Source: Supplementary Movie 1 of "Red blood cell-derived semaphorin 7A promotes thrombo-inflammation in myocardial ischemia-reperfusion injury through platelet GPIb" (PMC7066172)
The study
The authors examine the guidance protein semaphorin 7A (Sema7a) in myocardial ischemia-reperfusion injury in mice and patients, including its relation to platelets, neutrophils and platelet–neutrophil complexes. They inject mice with recombinant mouse Sema7a (rmSema7a) and also use mice lacking Sema7a.

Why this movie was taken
It is an intravital microscopy comparison of blood cells in small vessels (40 µm or less) of the mouse cremaster muscle, not the heart. Two panels are side by side: left "Baseline", right "rmSemaphorin7A". Neutrophils are magenta, platelets cyan. The supplement says the clips concentrate on the 15 min time point; how this applies to the baseline panel is unsure. Drawn overlays show how measurements are made: white crosses, stationary cells counted; white lines with yellow lengths in µm, distance from a neutrophil outside the vessel to its exit point; green circles, moving (rolling) cells being tracked; red lines, where present, platelet intensity profile along the vessel. No clock or scale bar is visible in the supplied frames; the frame interval is not given.

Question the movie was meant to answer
Does rmSema7a affect how neutrophils and platelets behave in and around small vessels, and if so, how?

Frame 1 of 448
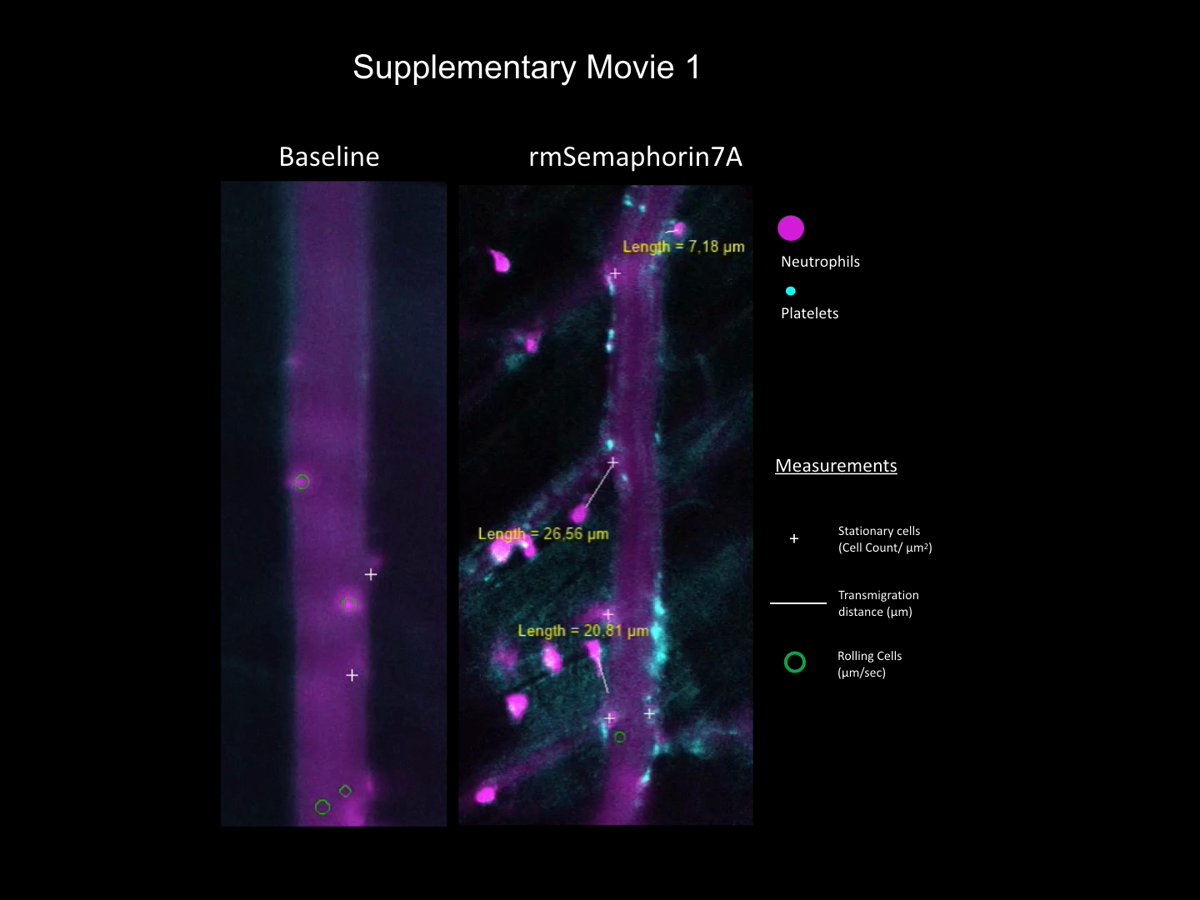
These are small vessels of the mouse cremaster muscle, probably venules, where endothelium, flowing blood and surrounding tissue meet. In such vessels, neutrophils are known to tether and roll on selectins, arrest through integrins, then cross the wall and crawl into the tissue. Platelets normally pass without sticking, but activated ones can bind endothelium or neutrophils, and P-selectin on them helps neutrophils adhere. The experiment asks whether rmSema7a shifts this balance.

At baseline, neutrophils engage the wall only sparsely: a few are tracked as rolling, two sites are marked as stationary, and the tissue outside holds no obvious neutrophils. Almost no discrete platelets line the wall, although this blurrier view could hide small ones.

The rmSema7a vessel is already in an inflamed state. Platelets stud its wall in patches, densest along one lower stretch, and several neutrophils are marked as arrested at its edge. Many others lie in the tissue, some elongated or tapered as crawling cells are, with measured distances of about 7 to 27 µm from their presumed exit points. These cells probably emigrated before the clip began; some may have left through the side branches. One frame from two different vessels cannot show movement or establish cause.

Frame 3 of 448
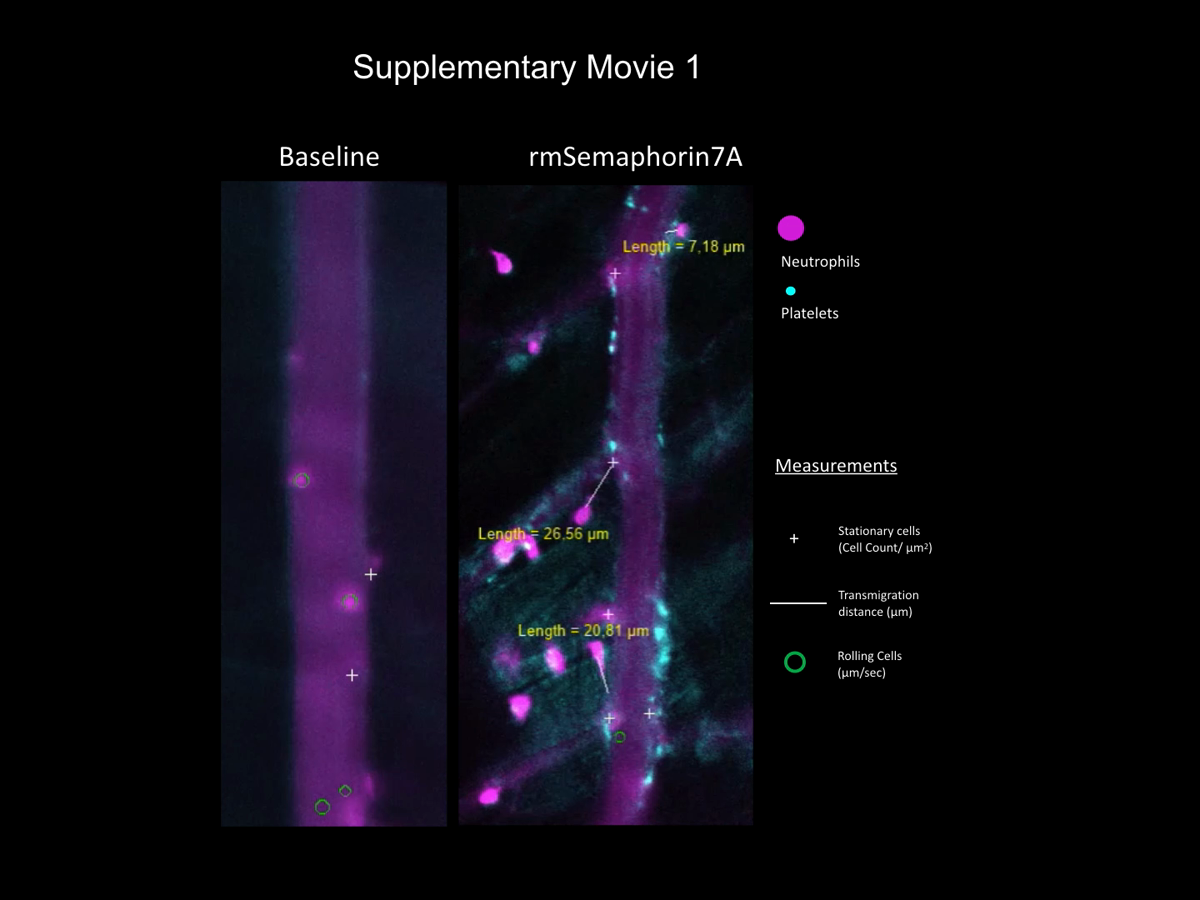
Over this very short interval no neutrophil visibly arrests, detaches or crosses the wall in either vessel. In the rmSema7a muscle, the vessel, its wall platelets and the neutrophils outside it shift sideways together by a small amount, so this is tissue motion, not crawling. The platelet patches and wall-associated neutrophils ride along with the vessel and keep their places on it. That fits attachment to the wall, since cells carried freely in the blood would be expected to move on, though two or three frames of unknown spacing cannot prove firm adhesion. The dense lower platelet patch looks more beaded, which a slight change of focus could explain.

At baseline, the two clearest neutrophils tracked as rolling have barely moved, and the faint cell at the wall upstream or downstream of them shifts about as much, so rolling is not yet demonstrated. Any rolling here is too slow to separate from tissue motion so far.

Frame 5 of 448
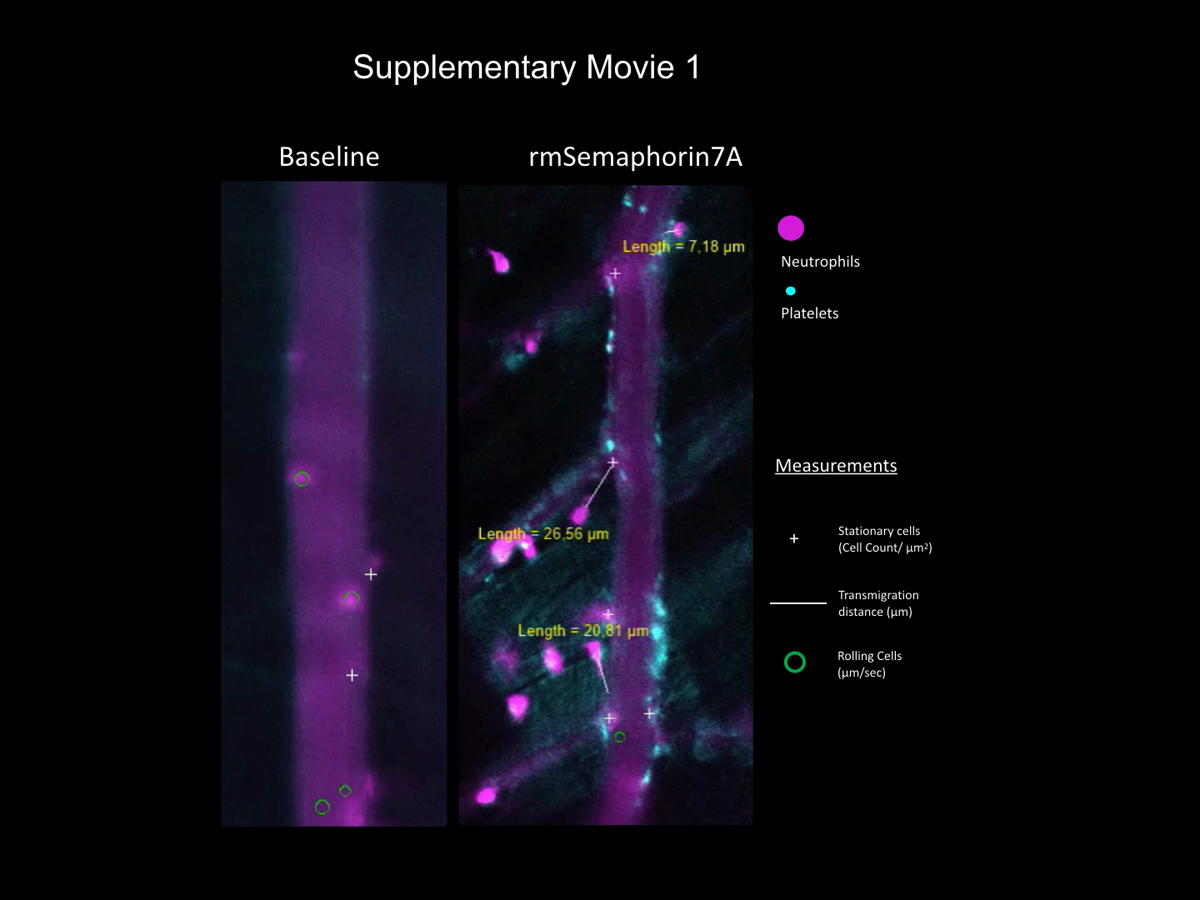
The baseline neutrophils give a first weak hint of rolling. The two tracked cells and the faint one ahead of them each edge forward again in the same direction, by only a small fraction of a cell diameter, while the vessel edges and a small platelet on the opposite wall stay put. Repeated small steps along the flow are what selectin bonds forming and breaking would produce, but the steps are too similar to tell the cells apart and small enough that focus or tissue motion could still account for them.

In the rmSema7a muscle, vessel, wall platelets and tissue neutrophils again shift sideways together, this time back toward where they began. The platelet patches keep their spacing and the tapered neutrophils keep their shapes and distances from the vessel, so no new arrest, release or emigration is visible. Another step in which platelets hold their places despite flow modestly strengthens the case for attachment. Crawling neutrophils typically cover only several micrometres per minute, so their stillness over so brief an interval does not mean they have stopped migrating.

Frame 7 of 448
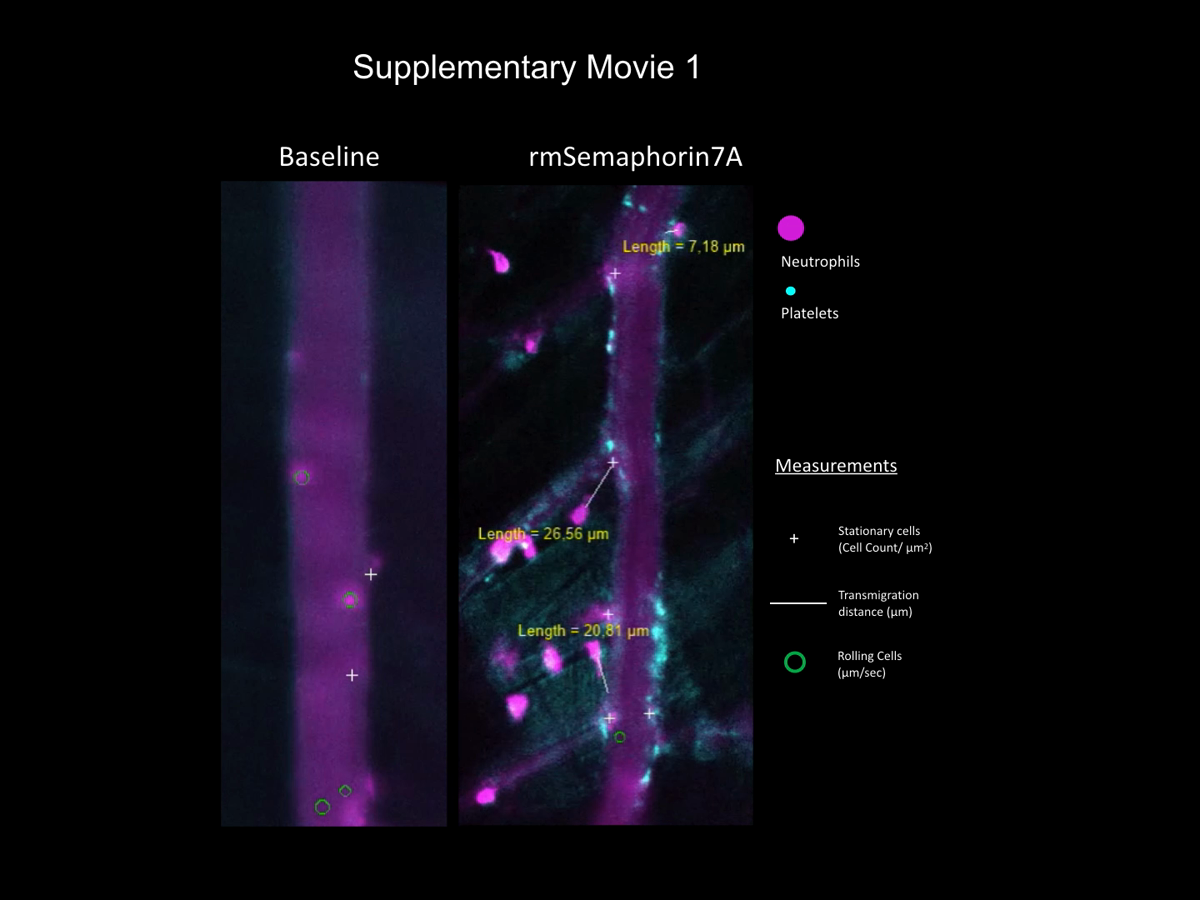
The baseline neutrophils keep edging along the wall by amounts still too small to prove rolling. The upper tracked cell moves slightly more than the lower one, which inches forward again, while the faint cell ahead of them hardly moves. A selectin-held neutrophil can pause between bond releases, so uneven steps would be expected, but focus and tissue motion still matter at this size.

In the rmSema7a vessel, the bright platelet clusters persist on the wall, and the tissue neutrophils keep their shapes and their distances from it. One compact platelet spot just upstream of the side-branch junction, lying over a faint haze in the neutrophil channel, now looks longer and softer. That could be platelets loosely held on the wall or on an out-of-focus neutrophil, or only a small focus shift, since the tissue signal and the lumen's shading change too. Only the bright clusters can be called persistently attached so far, and no neutrophil newly arrests or emigrates.

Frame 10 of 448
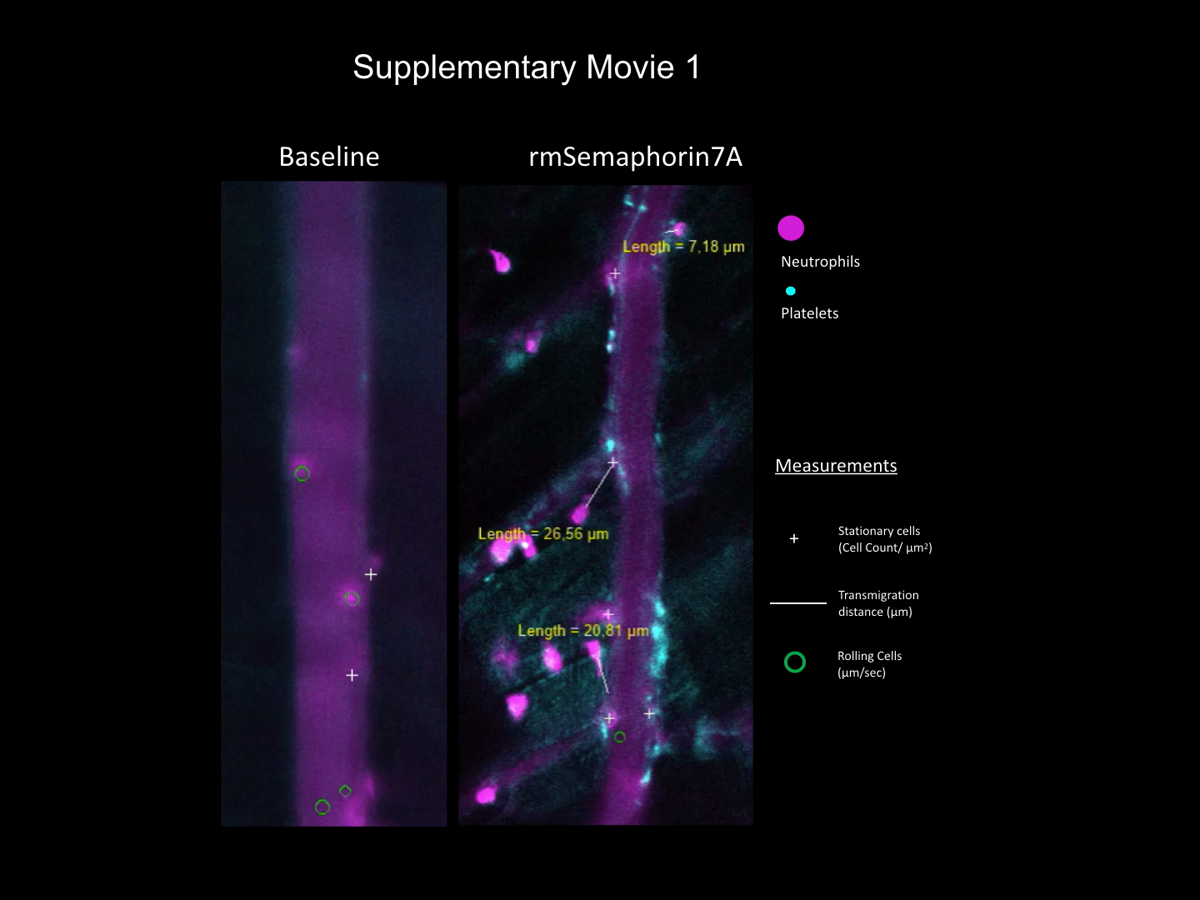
At baseline, neutrophils now seem to be creeping along the wall, as slow selectin-mediated rolling would produce. The upper tracked neutrophil takes the largest step, a substantial fraction of its diameter, and ends just ahead of its circle; the faint cell farther along the same wall and the lower tracked neutrophil advance about half as far in the same direction. The cell beside the upper stationary mark and a small platelet on the opposite wall keep their places, so whole-tissue drift is a poorer explanation, and unequal steps fit cells held by their own bonds. The steps are still small, so rolling is likely rather than proven.

In the rmSema7a vessel, the bright platelet clusters again stay at the same wall sites, fitting adhesion that withstands flow. A thin, faint platelet-channel streak has appeared just inside the upper wall. It could be platelets carried close to the endothelium and smeared by their speed, but a focus change across the curved wall is also possible. The tissue neutrophils hold their shapes and positions, and no new emigration is visible.

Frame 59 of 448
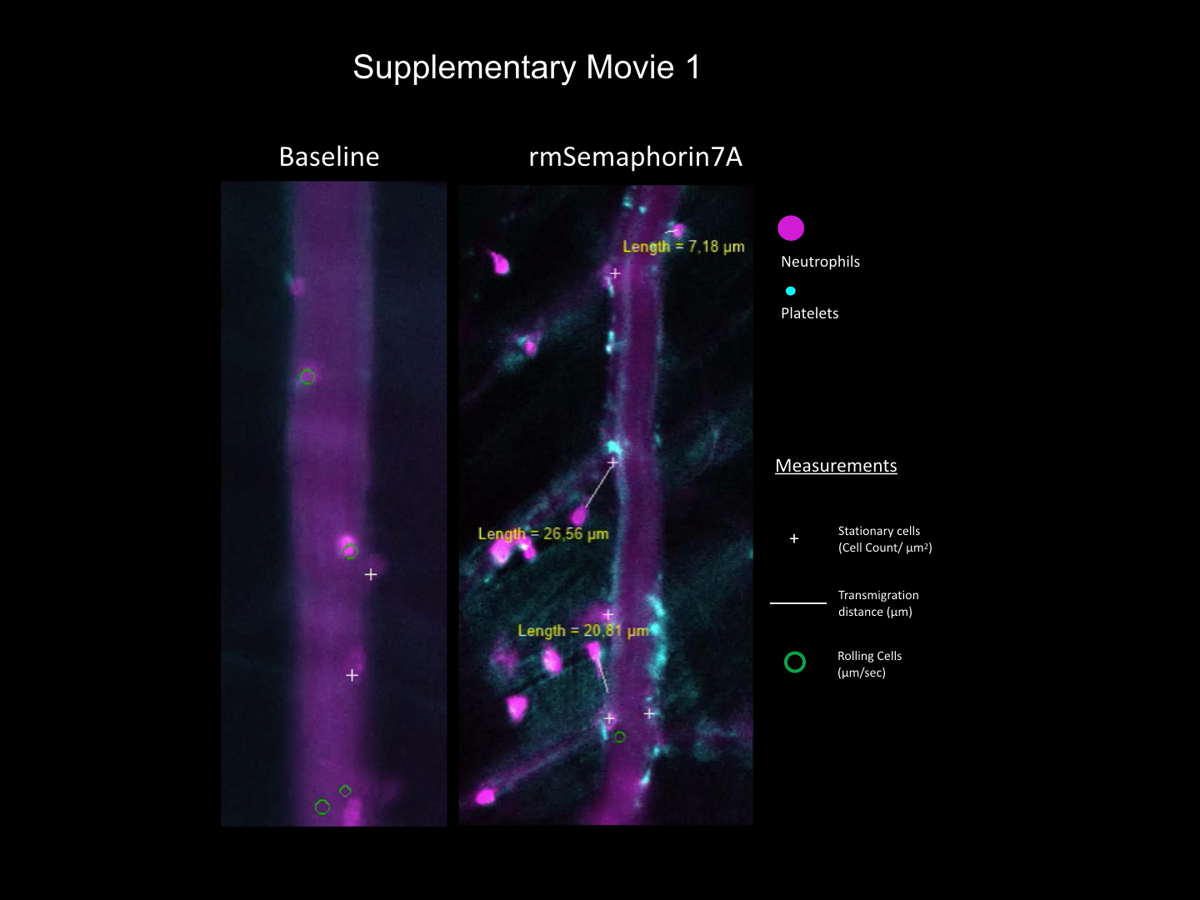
Neutrophils in the baseline vessel are clearly rolling. Both tracked cells and the fainter one ahead of them have advanced the same way along the wall, the upper tracked cell by a little more than a vessel width and the lower by about two-thirds of one. The cell beside the upper stationary mark has kept its place, so tissue drift cannot explain this. The unequal speeds fit selectin bonds forming and breaking at each cell's own pace. Small platelet spots travel at the margins of the faint leading cell and the upper tracked cell, so some baseline rollers probably carry platelets. A neutrophil beside the lower stationary mark has sharpened in place without any visible arrival, so it was probably already held there.

In the rmSema7a vessel, most platelet clusters have held their wall sites, making firm adhesion much more likely. The cluster at the side-branch junction looks about twice as large, but mostly because something is passing it: platelet signal together with a neutrophil-sized haze has crept about 12 µm along the wall and now overlaps the cluster. This is probably a slow-rolling neutrophil carrying platelets. Arrested and tissue neutrophils remain in place, with no visible emigration.

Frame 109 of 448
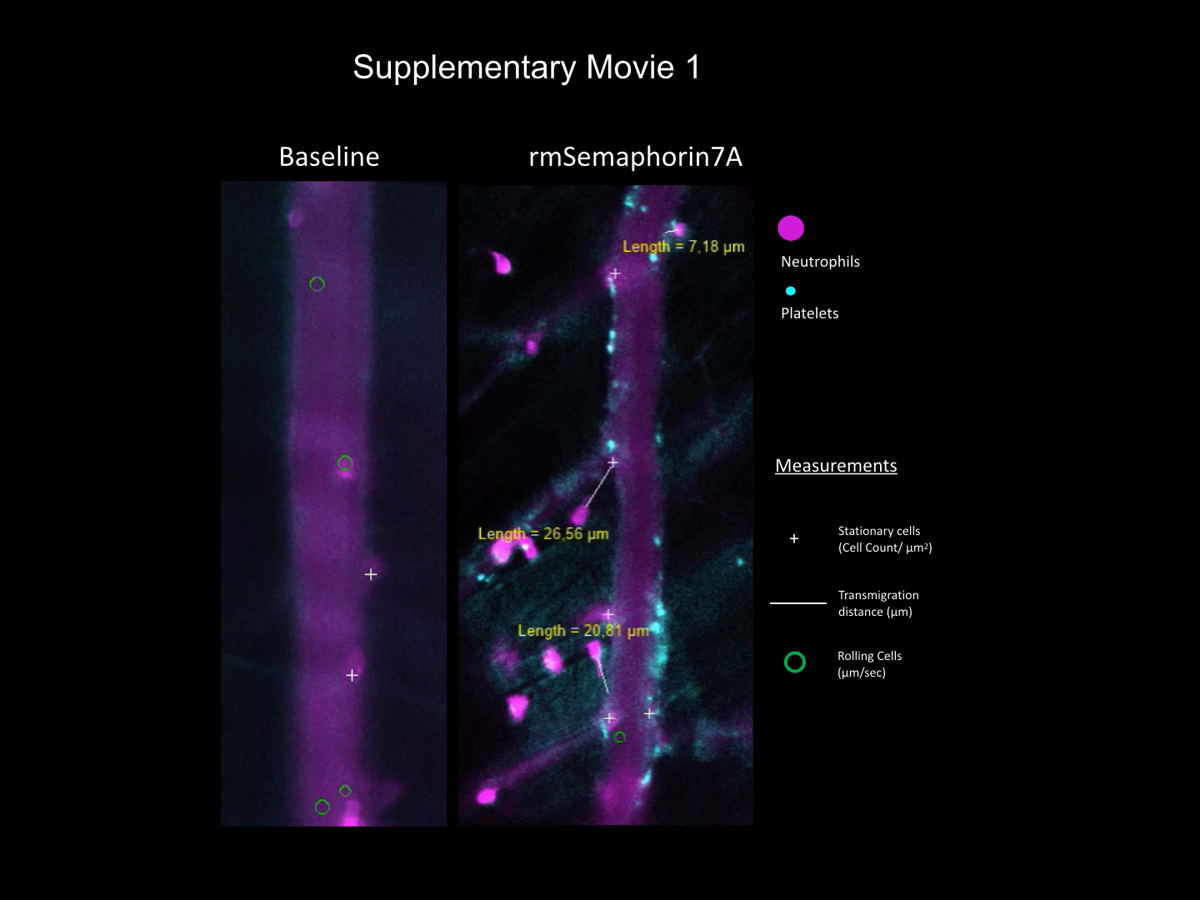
At baseline, neutrophils keep rolling, and one appears to lose its hold. The lower tracked cell and the faint cell farthest ahead each advance nearly another vessel width. The upper tracked cell travels a little farther, then vanishes from one image to the next, leaving its circle empty. Its last selectin bonds probably failed and flow swept it away, though loss of focus is possible. The neutrophils beside both stationary marks hold their places. Baseline adhesion is therefore sparse but not absent.

In the rmSema7a vessel, neutrophils roll too. The probable neutrophil carrying platelets leaves the junction cluster behind and moves about 33 µm along the wall, neutrophil and platelet signals together; the cluster returns to its earlier size, so it gained nothing lasting. A second neutrophil has crept into the upstream end as a soft, out-of-focus cell. Two new compact platelet spots have appeared on the opposite wall in the last few images, one downstream of the dense patch and one near the downstream end, while neighbouring clusters keep their look, so brief capture from flow is likelier than refocusing. Neutrophils outside hold their positions, with no visible emigration.

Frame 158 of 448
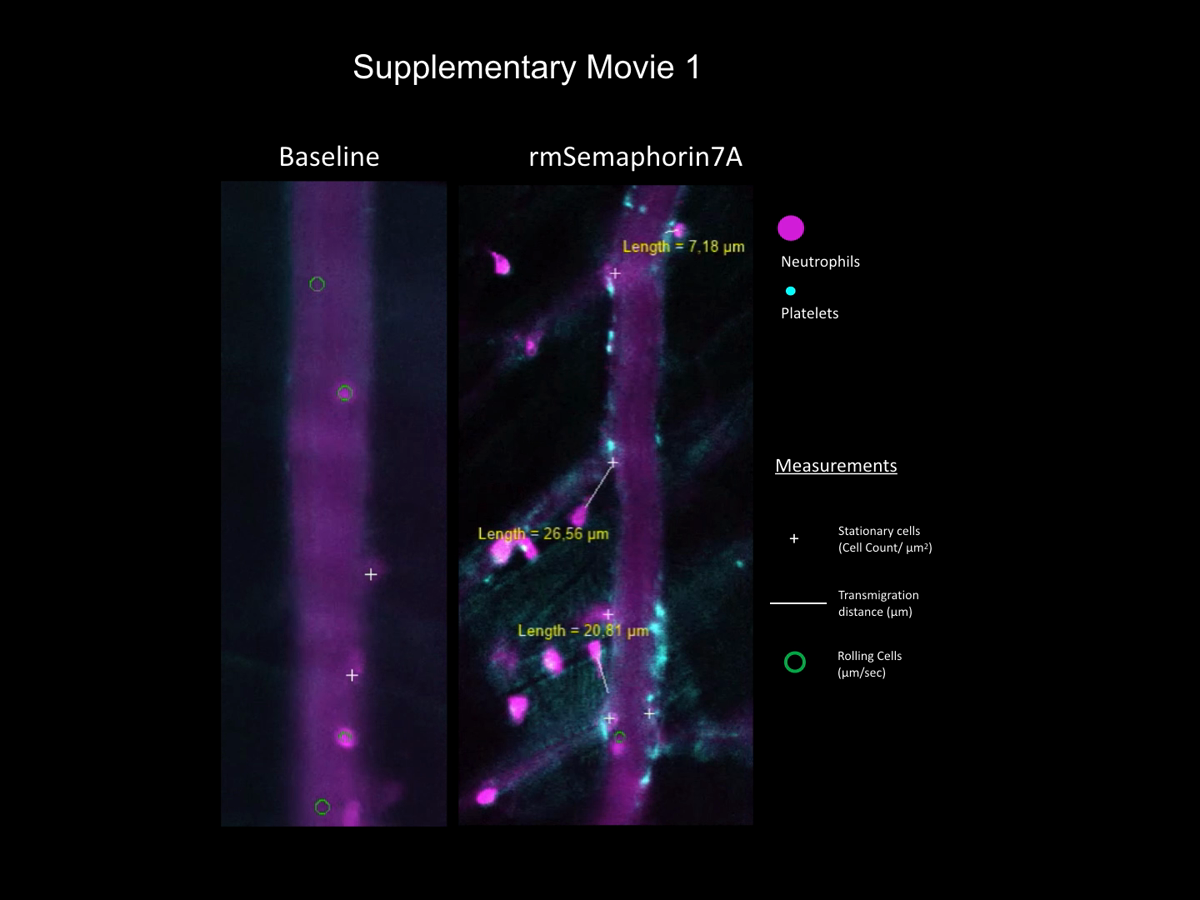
Rolling continues in the rmSema7a vessel in two neutrophils that behave differently, so the treated wall holds both moving and arrested cells. The one in the upstream part has moved about a vessel width, roughly 24 µm, with its last steps the fastest, and is reaching its tracking circle. The one farther along had carried bright platelet signal beside it; that signal disappears abruptly midway, while the faint neutrophil haze continues at about half its former pace. The platelets may have detached or turned out of focus. A platelet spot also joins the wall cluster by the downstream arrested neutrophil and stays there; whether it came off the roller is not shown.

At baseline, the tracked neutrophil farther along advances another vessel width, pausing briefly and then moving on, as expected when strained bonds release and reform. A newly entered cell covers a similar distance, darting forward and then braking. The faint leading cell has left the field, and both stationary cells remain.

In the treated muscle, the main platelet patches persist, but both recent spots on the opposite wall have gone; the one downstream of the dense patch lasted only a few images. No emigration is visible.

